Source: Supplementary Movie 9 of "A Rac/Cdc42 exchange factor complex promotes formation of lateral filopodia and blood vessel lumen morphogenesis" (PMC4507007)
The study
The authors grow human umbilical vein endothelial cells (HUVEC) on a confluent layer of human dermal fibroblasts, where they form tubules. They knock down Rho GTPases and their activators, including the Rac1 activator DOCK4, and examine tubule shape, filopodia (thin, actin-rich protrusions) and lumens.

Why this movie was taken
It is the control for a matching movie of tubules with DOCK4 knockdown. The HUVEC express EGFP, which marks the endothelial cells; no label is described for the fibroblasts. The culture is live, 7 days after seeding, imaged by confocal time-lapse. Single panel, shown in greyscale with a shaded, relief-like look; the paper does not explain this rendering. Frames are 1 min apart, and the printed clock runs from 0 to 15 min. A scale bar is drawn but its length is not labelled. It is not stated whether VEGF was added for this movie.

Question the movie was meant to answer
What do the filopodia on a control endothelial tubule do over 15 min, at its tip and along its sides?

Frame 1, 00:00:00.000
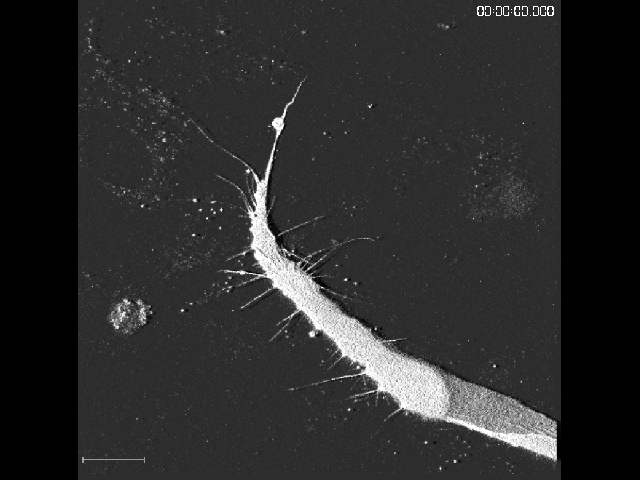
An endothelial tubule is sprouting through a fibroblast layer, and its leading end and flanks both carry filopodia in this first frame. EGFP reveals the HUVEC; the fibroblasts, which in such co-cultures supply matrix and growth factors, are essentially unseen. In sprouting vessels generally, a tip cell probes ahead while the cells behind it form the trunk. Filopodia are built from bundled actin that elongates at the far end and is drawn back at the base, so each can extend, sway or retract within minutes. Rho GTPases, including Cdc42 and Rac1, shape this actin, and DOCK4 activates Rac1. Here that machinery is unperturbed, giving the baseline for the knockdown.

The tubule narrows into a tip that sends out one long, stout process with a rounded swelling partway along, perhaps a pocket of cytoplasm, plus a very long, fine filopodium and several shorter ones. Many filopodia also leave the sides well behind the tip, some straight and others curved, so protrusion is not confined to the leading end. Farther back, the signal drops abruptly across a curved border, with a bright strip along one edge; this may be a neighbouring cell with less EGFP or a lumen, which one frame cannot decide. Which filopodia are growing is also still unknown.

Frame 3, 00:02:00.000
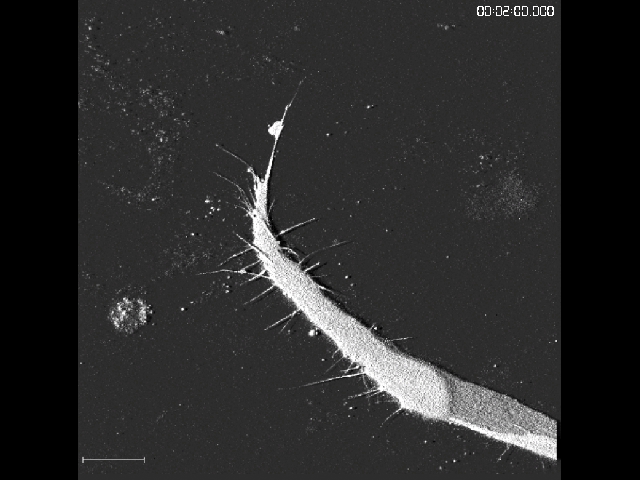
The tubule is remodelling its filopodia one by one, with some retracting while others extend, and its trunk does not visibly advance. At the tip, the very long, fine filopodium shortens by roughly half over two successive minutes, and the long curved one on the opposite flank also draws back and straightens. Meanwhile, a side filopodium carrying a small bead lengthens, mostly in the first minute. Its bead stays put as the end moves outward, which fits actin being added at the far end, and a new protrusion rises nearby.

Neighbours behaving oppositely suggests that each filopodium sets its own balance between tip assembly and rearward actin flow or disassembly, although fine ends leaving the focal plane could exaggerate the shortening. The stout tip process barely changes length, so it is probably better anchored. Its swelling bulges to one side and shifts slightly toward the tubule, consistent with mobile cytoplasm. The curved border farther back holds still.

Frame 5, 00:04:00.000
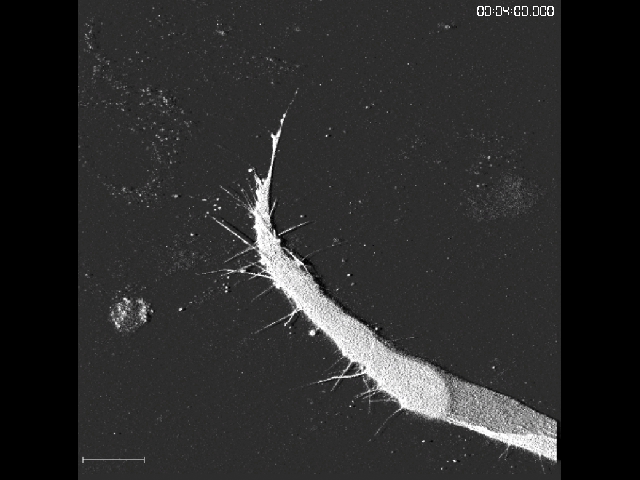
The stout tip process loses its swelling, which shrinks within the first minute and is only a small side nub by the second. The shaft below the nub looks slightly thicker and no detached fragment is seen, so the cytoplasm has probably drained back into the process, although a shift out of focus is possible. The process's far end draws back only slightly.

Along the flank, turnover continues in both directions. One straight, bright filopodium on the beaded side more than doubles its length over the two minutes, faster in the second, as expected from sustained actin assembly at its end. The beaded filopodium has stopped growing, and a second shaft from the trunk now meets it near its bead. Farther back, a second filopodium forms beside an existing one while the faint end of a long neighbour draws in. On the opposite flank, several shrink or fade, and a curved one comes to lie along the trunk.

The fine tip filopodium keeps its length but dims along its whole shaft, mostly in the first minute, so it is now thinning or leaving focus and no longer clearly retracting.

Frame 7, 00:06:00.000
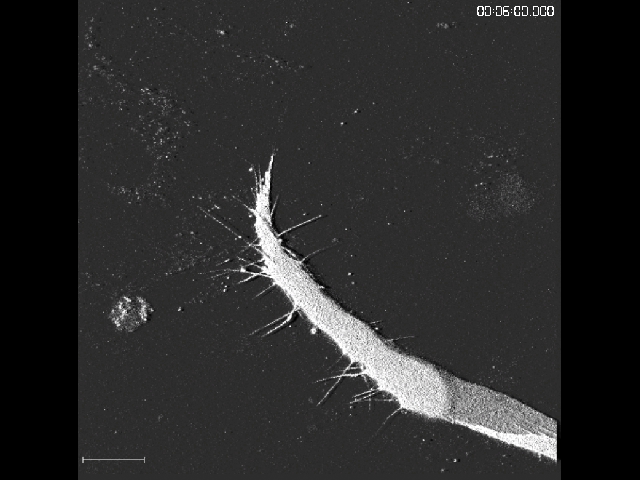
The sprout is pulling in its main forward probe while its flanks keep extending filopodia. The stout tip process loses well over half its length across the two minutes and absorbs its remaining side nub, so its earlier steadiness did not reflect a lasting anchor. It probably detached from the matrix and was drawn back by rearward actin flow, contraction or membrane tension. A bright spot lying just beside the tip does not move, so this withdrawal does not visibly pull on its surroundings there. A faint thread beyond the process's end at five minutes could be a retraction fibre, a remnant still stuck to the substrate. Beside the shortened process, several fine, parallel strands now stand out, but their ends reach little farther than before, so they are probably being exposed as cytoplasm leaves between them more than newly extended.

Behind the tip, a straight filopodium on each flank lengthens, the one on the denser side in the first minute and thinning as it does. Farther back, a stubby filopodium grows nearly level with its long neighbour, and another extends outward. The trunk holds its position, so probing and trunk advance remain uncoupled on this timescale.

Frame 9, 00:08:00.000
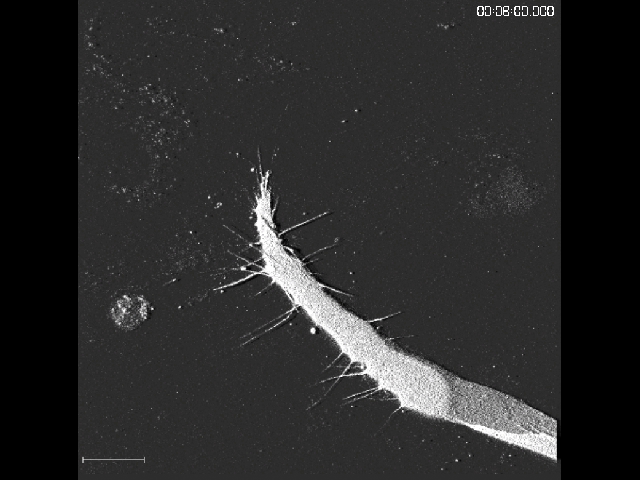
The sprout draws in most of what remained of its stout forward process while its flanks raise new filopodia, so protrusion is being redistributed along the tubule rather than shut down. The tip process shortens again, mostly in the first minute, leaving a brush of strands. One fine strand in this brush lengthens over both minutes, faster in the second, and by eight minutes projects ahead of the rest, so actin assembly at the very tip continues beside the withdrawing process.

On the sparser flank, one filopodium grows from barely a nub in the first minute and keeps lengthening in the second, while a short one farther back extends over both minutes. This shows that trunk membrane well behind the tip can start and sustain actin assembly, probably at local sites of GTPase activity. On the denser flank, a filopodium beside the beaded one roughly doubles in length, yet a long neighbour nearer the tip shortens, chiefly in the second minute. The previously stubby filopodium straightens and extends alongside its partner. The trunk behind holds still, and the cytoplasm-filled front begins to slip back slightly.

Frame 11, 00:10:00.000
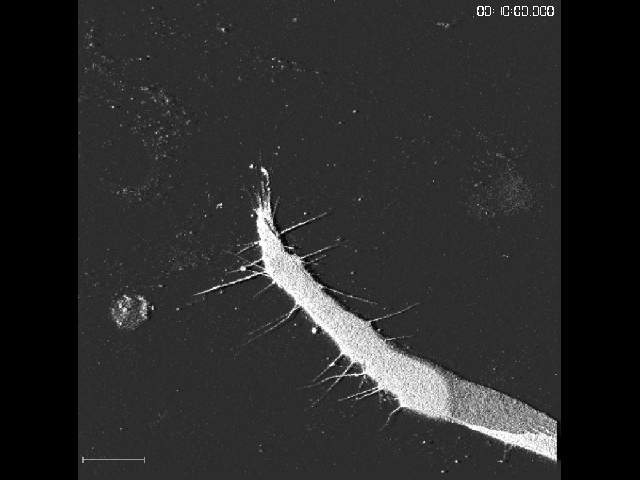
The sprout is still withdrawing cytoplasm from its tip while actin assembly continues in side filopodia. The broad base of the tip brush recedes by roughly a sixth of a scale bar, mostly in the first minute. A few thin strands remain, with their far ends nearly where they were, and one carries a bright, kinked end from nine minutes. They are probably retraction fibres or filopodia still attached to the matrix, exposed as the cell body pulls back between them. The bright spot beside the tip, still until now, starts to drift forward, away from the sprout. In collagen gels, markers move away from a sprout that relaxes and toward one that pulls (PMC6946139), so the tip is probably losing its grip on the matrix. The fine filopodium ahead of the brush fades, by retracting or leaving focus.

On the denser flank, the filopodium beside the beaded one grows at a similar rate in both minutes, implying sustained assembly, while its long neighbour nearer the tip retracts. On the sparser flank, two filopodia lengthen well behind the tip, one steadily and the other faster at first. Far back, the bright strip again shows a small protrusion, as it briefly did at two to four minutes. Adjacent sites therefore still behave independently.

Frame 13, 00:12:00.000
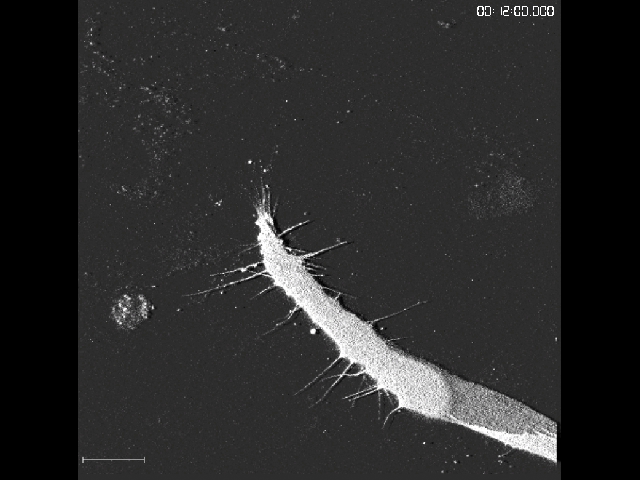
The sprout loses the outer part of its leading strands, while its flank filopodia keep switching between growth and retraction. The kinked strand holds for the first minute, then disappears down to the height of the surrounding brush in the second, leaving two small bright dots on its former line. Both were already bright beads on the strand, and the dots stay out rather than being carried back, while the tip's base is nearly stationary. That fits a stuck retraction fibre thinning or breaking and leaving membrane remnants, although loss of focus is possible. The older spot beside them, present from the start, keeps drifting away from the tip.

On the denser flank, the long filopodium beside the beaded one extends in the first minute, then stalls and thins. The beaded one, which had stalled and then shortened, extends in the second as its bead becomes less round; it now runs mainly along the second shaft that meets it at the bead, so the new growth may belong to that shaft. A long pair farther back shortens. On the sparser flank, the filopodium nearest the tip retracts mainly in the second minute, yet its neighbour thickens and extends slightly, and short filopodia gather beside it. Farther back, one retracts, mostly in the second minute, and a small protrusion arises near its base by twelve minutes. The trunk still does not advance.

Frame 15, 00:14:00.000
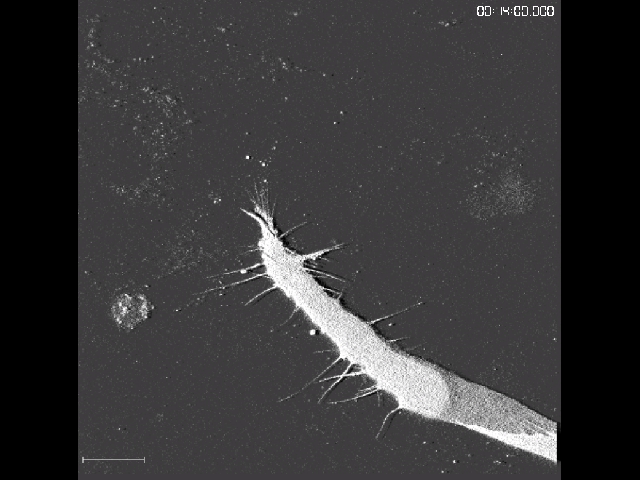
The sprout reverses its withdrawal at the tip by pushing out a new, stout process beside the old brush, angled toward the denser flank. It starts as a short point in the first minute and lengthens mainly in the second. Its breadth suggests several actin bundles or cytoplasm flowing in, not a single fine filopodium, although part of the brush swinging sideways could contribute. The remaining strands fan out. The two dots left by the broken strand persist, as expected of membrane remnants held on the matrix, and they drift farther from the tip together with the older spot beside them, so the surroundings themselves are probably moving.

On the denser flank, the long filopodium beside the beaded one retracts, while the shorter one just behind it lengthens. Farther back, several extend, a curved one straightens as it grows, and a small new filopodium emerges. On the sparser flank, one long filopodium extends and then shortens, while others converge at its thickened base and a short neighbour grows. Local actin assembly is therefore still being redistributed, with the tip exploring a new direction before the trunk advances.

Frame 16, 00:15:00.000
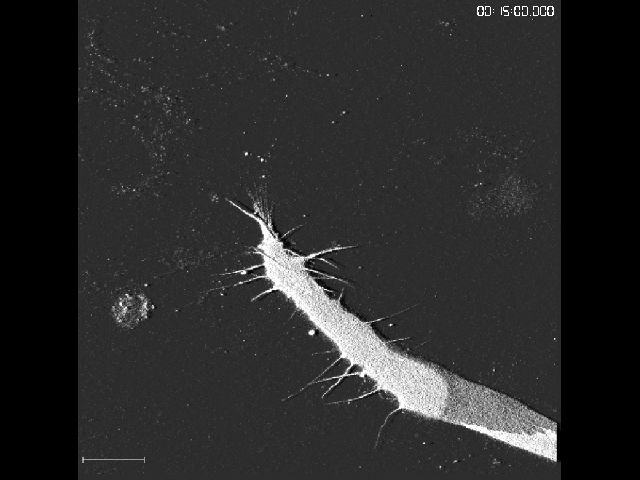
The sprout extends its new forward process, which nearly doubles in length in this minute and tapers to a thin, straight end. This sustained growth supports real protrusion, more than the old brush swinging sideways, and probably reflects actin bundles elongating from a narrow cytoplasmic base. The brush persists beside it, and the dots ahead shift still farther from the tip.

The flanks near the tip behave oppositely. On the sparser flank, the leading long filopodium extends as the strands crowded at its base splay apart, and a hooked spike farther back straightens outward. On the denser flank, the beaded filopodium and those just behind it shorten or fade; the background was raised only in the previous frame, and the losses also show against the frame before it, so they are probably real. Farther back, short parallel filopodia disappear while the rearmost one lengthens.

Over 15 minutes, this control tubule continually replaces filopodia at its tip and along its sides without trunk advance, and its cytoplasm-filled front ends about three-quarters of a scale bar behind where it began. The curved border stays fixed, leaving lumen versus neighbouring cell unresolved.

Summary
The sprout explores its surroundings by growing and withdrawing protrusions at separately controlled sites, probably through local Rho GTPase control of actin, which the movie does not label. At 0 min the narrow tip carries a long, stout process and filopodia line both flanks. The process loses its swelling by 4 min and is mostly withdrawn between 4 and 8 min. Cytoplasm then leaves the tip, exposing fine strands that are probably retraction fibres. By 15 min the cytoplasm-filled leading end has receded by about three-quarters of a scale bar, nearly all of it after 7 min, while the trunk farther back holds. Meanwhile flank filopodia start, lengthen, pause and shorten within 1–2 min, often opposite to their neighbours. From 13 to 15 min a new stout process grows beside the strands in a new direction. Losing one probe therefore does not stop protrusion elsewhere.

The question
The movie answers this clearly for the tubule shown, in descriptive terms. Filopodia on the flanks turn over continually: a sparser-flank filopodium grows from a nub at 6 min until 10 min and shortens by 12 min, a denser-flank one lengthens steadily from 6 to 11 min and retracts after 12 min, and the beaded one grows, stalls and shortens before growth resumes at its bead by 12 min, perhaps from a second shaft. The tip changes most in net terms, losing its main process (4–8 min), thinning to strands (8–12 min) and starting a new process (13–15 min). The answer is partial for rates and lifetimes, because filopodia can leave focus, change can outpace one-minute sampling, and the scale bar is unlabelled. One tubule cannot define normal behaviour or show the effect of DOCK4.

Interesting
First, a spot beside the tip that is still for 8 min then moves away from it by about a quarter of a scale bar by 15 min, faster toward the end. The two dots left by the broken strand move with it after 12 min, a nearby cluster moves less, and distant debris barely shifts. The drift begins as the front recedes, before the strand is lost at 12 min, so strand release alone cannot have started it. In collagen gels, markers move away from a relaxing sprout and toward a pulling one (PMC6946139), so the matrix is probably recoiling as tip traction falls; markers there also moved away while protrusions extended, so the new process could add to the last steps. Confidence is moderate for the motion and low for the cause; test with fluorescent matrix beads and a membrane marker.

Second, the bright strip beside the dimmer rear segment thickens by nearly half where it leaves the field, mainly after 10 min, and gains a ragged edge, while its forward end thins slightly and the curved border stays fixed. A brighter cell may be spreading over a dimmer neighbour, which fits a lumen alone less well. Confidence is moderate for the widening and low for the cause; test with z-stacks, mosaic labels and VE-cadherin.

Third, several sparser-flank filopodia share one thickened base near the receding tip by 14 min and splay from it at 15 min. It could be a rival leading site. Confidence is low; test with longer imaging and Rac1 or Cdc42 activity sensors.

